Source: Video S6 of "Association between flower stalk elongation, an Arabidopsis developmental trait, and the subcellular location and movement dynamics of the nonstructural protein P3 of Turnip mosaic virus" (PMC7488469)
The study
The authors compare P3 from two TuMV strains, UK 1 and JPN 1, which affect Arabidopsis development differently. They express fluorescently tagged P3 transiently in Nicotiana benthamiana leaves by agroinfiltration and follow it by live confocal microscopy.

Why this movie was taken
It belongs to a set filmed to follow P3 inside living cells at different times and for both strains. Here leaf epidermal cells express wild-type UK 1 P3 fused at its C-terminus to GFP (green), about 2 days after infiltration, with no drug treatment. The red signal is not explained for this movie; it is probably chlorophyll autofluorescence. Single panel, 30 frames; frame interval and total duration not stated. Scale bar 20 µm.

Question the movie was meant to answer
How is P3[UK1]-GFP distributed in the cell at this time, and what, if any, movement does the labelled material show?

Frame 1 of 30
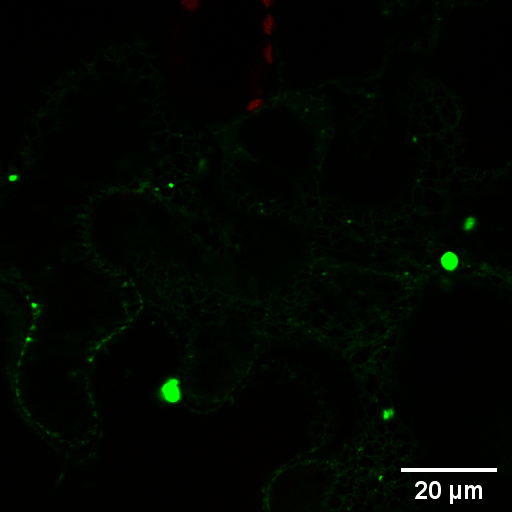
The cells here are leaf epidermal pavement cells, in which a large vacuole presses a thin layer of cytoplasm against the lobed walls. That cortical layer holds the endoplasmic reticulum (ER), a network of membrane tubules that is constantly remodelled, and in plant cells myosin motors running on actin drive much of the ER and organelle movement. P3 is a potyviral membrane protein, made here without the rest of the virus. In other potyviruses, such as tobacco etch virus, P3 inserts into the ER and forms mobile inclusions linked to Golgi and actin. The movie asks whether P3[UK1]-GFP behaves similarly.

At this moment P3-GFP occupies two very different pools. A faint pool traces a polygonal mesh of tubules across the cell cortex, the pattern of cortical ER, and appears as thin beaded lines where the cytoplasm is cut edge-on along the walls. A concentrated pool sits in submicron puncta on or near this mesh and in a few larger bodies, probably inclusions built from accumulated P3, perhaps with trapped membrane: a round one nearly 4 µm across, a lobed one about 5 by 4 µm pressed against a wall, and some of 1.5–2.5 µm. The largest are saturated, so their true content is unknown. Dark areas without mesh are probably vacuole or cells expressing little P3. The few chloroplasts, probably seen by autofluorescence, show no evident P3-GFP. Movement cannot be judged yet.

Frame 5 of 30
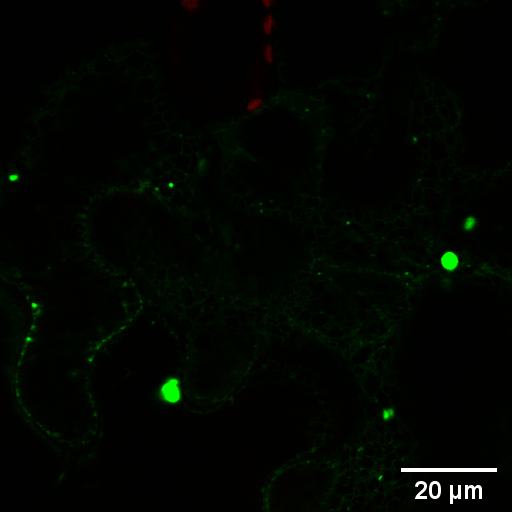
P3-GFP is mostly stationary, with movement limited to a few puncta and tubules. The large inclusions stay put and keep their shape, which shows the cell is not simply drifting. In the central pavement cell a minority of ER tubules shift beside polygons that keep their outlines, while the ER of the cell to its upper left hardly changes. The big bodies may be too bulky to be carried, or anchored or wedged against the wall.

Most small puncta, including the bright ones along the lobed walls, are as fixed as the inclusions. The exceptions lie mainly in the central cell. One punctum beside a long, straight ER strand moves about 1 µm along the cell, away from the large round inclusion, within the first two intervals and then stalls; fainter ones shift a similar distance in other directions. Such short moves fit puncta attached to ER that is itself wavering or being remodelled, though brief motor-driven steps or thermal motion on a tether are possible. No long-range streaming of puncta is seen yet, and without a frame interval I cannot give speeds.

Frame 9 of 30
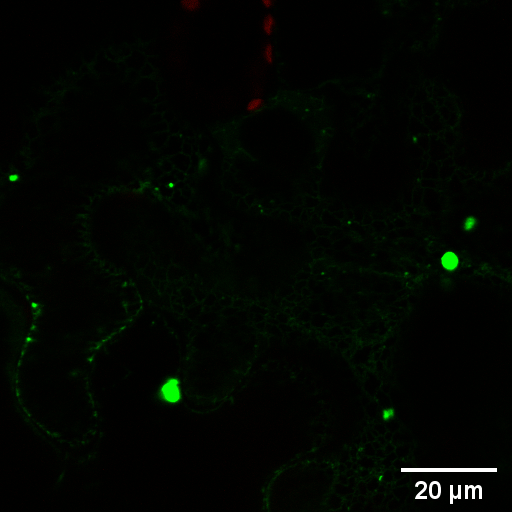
The ER keeps adjusting in place, and P3-GFP is still not carried far. In the central pavement cell some fine tubules shift, but most polygons, a longer, straighter strand and the larger openings near the cell margin persist. The cortical ER thus seems to combine stable stretches with a few labile links. In N. benthamiana leaf epidermis, ER-plasma membrane contact sites sit as stable spots on relatively stationary tubules (PMC5100027), and actin and myosin drive most remodelling (PMC7094074); that may apply here, but neither actin nor contact sites are labelled.

The puncta behave individually. The one beside the long strand that had moved away from the large round inclusion now drifts back by about 0.7 µm, in uneven steps with a pause. It is still more than 25 µm from that inclusion, so this is a return along its own path, not an approach. The punctum at the far end of the strand, nearer the inclusion, does not move at all. Farther back in the cell one member of a close pair edges nearer its fixed partner, from about 1.5 to 1.1 µm. Bulk flow would probably have moved neighbours alike, so local membrane motion or intermittent motor pulling is likelier. The large inclusions neither move nor visibly gain puncta.

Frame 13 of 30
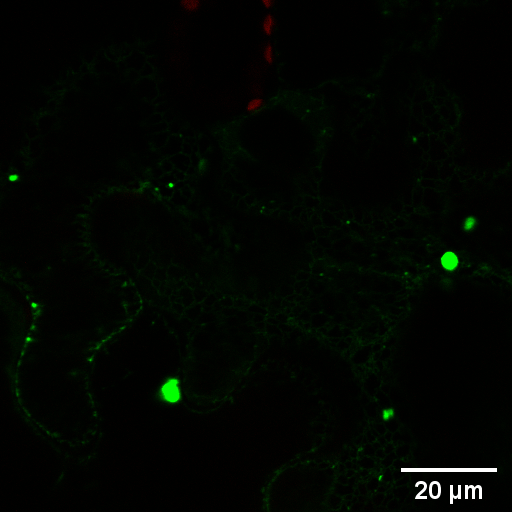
The P3-GFP puncta are shuffling locally rather than travelling. In the central pavement cell, the punctum beside the long strand first creeps slightly farther toward the large round inclusion and then slips back by about 0.6 µm in one interval. A second reversal weakens the idea of steady motor transport and favours a punctum riding on ER that wavers or is pulled back and forth, although brief opposing motor pulls could look the same. The punctum at the strand's other end, nearer the inclusion, stays fixed.

Farther back along the cell, the two close puncta also differ in behaviour: both change little at first, then one closes to about 0.6 µm and swings sideways by somewhat under 1 µm past its stationary partner. They stay distinct, so this is an encounter without visible fusion, and it again argues against bulk flow. The long strand keeps its overall brightness, with small local changes along it. Around it a few tubules shift while most polygons and the larger openings persist. The large inclusions remain fixed, with no visible capture of puncta.

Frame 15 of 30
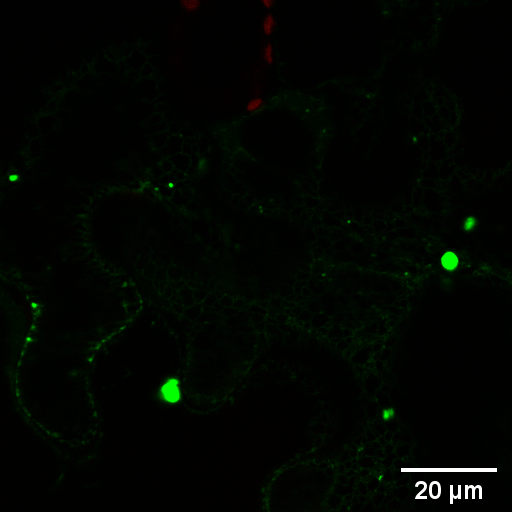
The two puncta at the ends of the long ER strand keep their contrasting behaviour, which supports local, intermittent forces over steady transport. The one nearer the large round inclusion remains fixed, as it has been from the start. The mobile one farther back, which had just slipped away, holds for an interval and then steps a little under half a micron toward the inclusion again. A strand sliding as one unit should have moved both, so membrane is probably wavering or being tugged section by section, or the mobile punctum is only loosely tethered.

In the close pair farther back in the cell, the mobile punctum swings back by roughly half a micron to the side it came from while its partner barely moves, and the two stay distinct. The long strand persists, and around it a few tubules shift while most polygons and the larger openings stay, in keeping with a partly anchored ER. The large inclusions stay fixed and capture no visible puncta.

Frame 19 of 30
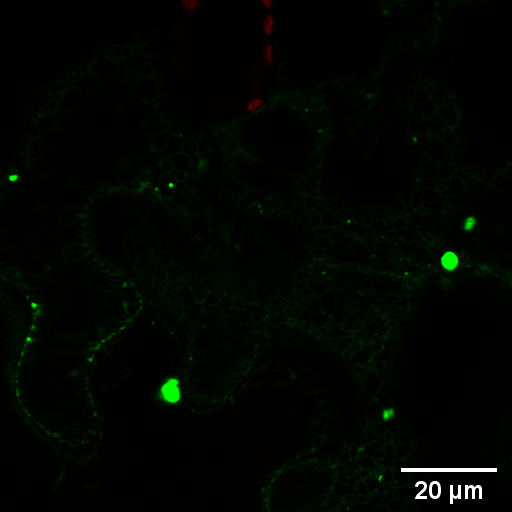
The widest P3-GFP movement so far is a quick out-and-back run. In a lobe of the central cell, a punctum beside an ER polygon shifts just over 1 µm in two intervals and then returns by nearly 2 µm in the next two, while the polygons around it stay in place. The punctum probably slides along a tubule, or rides one that swings, and its prompt return speaks against lasting transport.

The other mobile puncta move less. On the long strand the rear one slips about half a micron away from the large round inclusion and comes back, while the front one stays fixed. At the edge of the rounded mesh-free area near the chloroplasts, another creeps almost 1 µm in small steps over the whole interval. The close pair separates from about 0.8 to 1.2 µm as one member moves and its partner stays put, which further argues against fusion.

Along the cell margin near the largest inclusion, a punctum becomes distinct and moves about 0.8 µm away from the cortical line. It may be P3 gathering on the membrane, but a punctum entering the focal plane is at least as likely. The large inclusions remain fixed, with no visible capture of puncta.

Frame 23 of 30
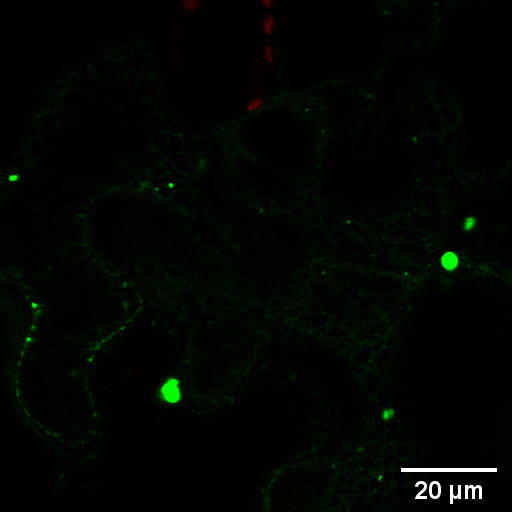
P3-GFP puncta still move back and forth on a largely persistent ER, and the close pair farther back in the cell comes together. The mobile member nears its fixed partner over two intervals, still resolvable, and then only one slightly elongated spot is left. That spot is no brighter at its peak than the fixed partner alone, and the pair's summed signal is about a quarter lower, so the mobile punctum has probably slipped partly out of focus. Full fusion within the plane should have kept their combined signal.

Beside the long ER strand, the rear punctum moves about 0.8 µm away from the large round inclusion and then returns, while the front punctum and the inclusion stay still. The punctum beside the mesh-free area undoes its earlier creep within two intervals and then nearly holds. The one in the cell lobe creeps out again by about 1 µm. The punctum near the largest inclusion slides back to the cortical line by about 0.8 µm and dims but remains visible, so its excursion was also reversible. These returns fit tethered puncta on wavering or locally tugged membrane better than steady transport. The large inclusions remain fixed.

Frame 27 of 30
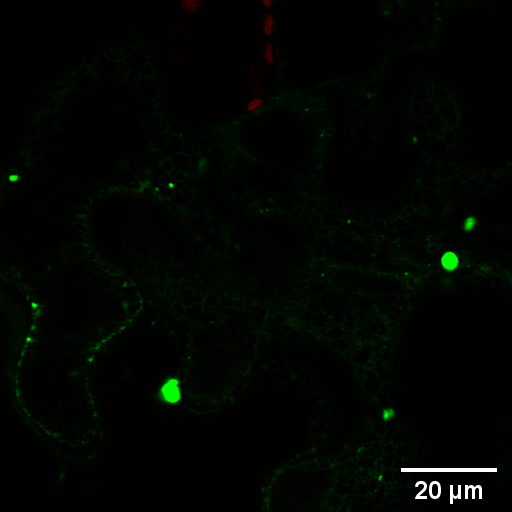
The close pair of P3-GFP puncta did not fuse. In the next frame two puncta are resolved again, and the mobile one has changed sides: it now lies beside its fixed partner, on the side facing the large round inclusion. It wavers, draws close once more and ends about 1.2 µm away. The single spot seen before was therefore a brief overlap or an excursion out of focus, although contact followed by release cannot be excluded. Swinging around a fixed neighbour fits a small body tethered to ER near the same junction.

On the long strand, the front punctum stays fixed while the rear one only wavers by up to half a micron, with no net run. The punctum beside the mesh-free area jitters and then shifts by a little under 1 µm along its edge. The one near the largest inclusion brightens at the cortical line and slides about 1 µm along the margin, so it has persisted. A few ER tubules keep shifting, yet most polygons, the strand and the larger openings persist, again suggesting a partly anchored network. The large inclusions remain fixed, with no visible capture of puncta.

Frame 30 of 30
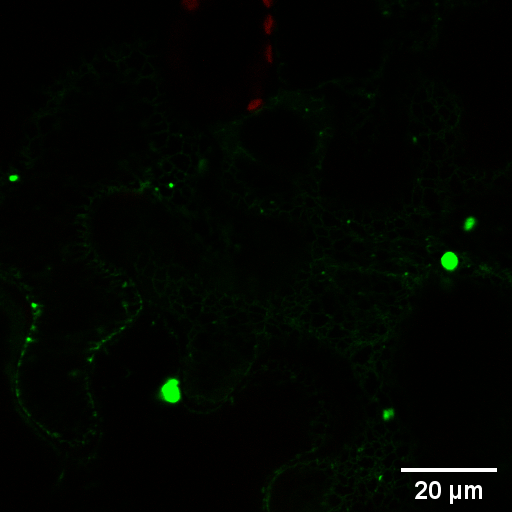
The close pair of P3-GFP puncta meets again: the gap of about 1.2 µm narrows to 0.7 µm, and by the last frame only one compact spot is left. Its partner has stayed in place throughout. As at the previous meeting, the pair's summed signal falls, here by about a fifth in the last interval, so the mobile punctum has more likely slipped partly out of focus than fused, but with no later frames a merger cannot be excluded.

On the long strand the front punctum is still fixed, while the rear one jumps about 0.6 µm toward the round inclusion and falls back. The punctum beside the mesh-free area springs back by nearly 1 µm and moves out again. A few ER tubules shift, and the large inclusions stay fixed.

Across the movie, then, P3[UK1]-GFP is shared between a faint, largely persistent ER network, many fixed puncta, a few mobile ones that shuttle within about 1–2 µm, and static inclusions that visibly capture none of them. The rear punctum's mean squared displacement stops growing appreciably after two frame intervals, the mark of confined motion. These puncta are probably tethered to ER that wavers. Actin–myosin tugging is plausible but untested, and disorganised, Brownian-like motion of ER junctions also remains when actin is disrupted (PMC7094074).

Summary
P3[UK1]-GFP occupies three linked or neighbouring compartments in these leaf epidermal cells: a cortical mesh with the pattern of ER, submicron puncta on or near it, and inclusions about 1.5–5 µm across. From frame 1 to 30 the inclusions stayed fixed and kept their shape. Most ER polygons and about 90% of bright spots also kept their places; a minority of tubules shifted, mainly in the central cell.

A few puncta in that cell moved back and forth. One beside a long ER strand moved 1 µm away by frame 3, came back by frame 9 and then wavered to the end, while its neighbour at the strand's other end never moved. A punctum in a cell lobe made the widest excursion, about 2 µm out and back around frames 15–19. One member of a close pair circled its fixed partner; the pair showed as one spot in frames 22–23 and 30, with less total signal, and as two in between.

This independent, reversible, confined motion suggests that puncta are tethered to ER that wavers or is locally tugged, perhaps by actin and myosin as in other plant cells. Neither was labelled. Times are frame numbers only, because the interval is unknown.

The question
The movie answers partly. Distribution is fairly clear: frame 1 already shows the faint ER-like mesh, puncta and bright inclusions, and frame 30 shows the same arrangement. No ER or Golgi marker confirms these identities, and saturation hides how P3 is apportioned.

Movement is also clear in kind: most labelled material stays put, a few puncta shuttle within about 1–2 µm (frames 1–30), and large inclusions do not move. No long-range streaming or capture of followed puncta was seen. Speeds, driving force and motion out of the focal plane remain unknown, and this one field cannot show whether the behaviour is specific to UK 1.

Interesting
1. Labelled material moves much less here than in other movies of the study. About 90% of bright spots in frame 1 still have a spot within 0.3 µm in frame 30, against roughly 20% in two other 30-frame movies. A shorter frame interval, or unusually quiet actin and myosin, could explain this. The second idea matters because ER remodelling is largely abolished without a working actin–myosin system, leaving some disorganised, Brownian-like motion (PMC7094074), and the treatment of this field is inferred rather than stated. I am confident of the difference, not of its cause. The acquisition times, and an actin marker in the same cells, would decide.

2. Many bright spots along the lobed walls stay at the same sites from frame 1 to 30, while several puncta on the open mesh move. They may mark anchored ER, ER–plasma membrane contacts or plasmodesmata. I am confident that they persist, but not of their identity. Callose staining and VAP27 or SYT1 markers would help.

3. The close pair of puncta meets, parts and meets again, the mobile one changing sides. This could be a tethered body swinging about a shared ER junction, or two bodies passing at slightly different depths. Confidence is moderate for repeated approach and low for contact, because the pair's summed signal drops each time they appear as one. Fast volumetric imaging with an ER marker and photoconvertible P3 would show whether they exchange material, and latrunculin would test dependence on actin.

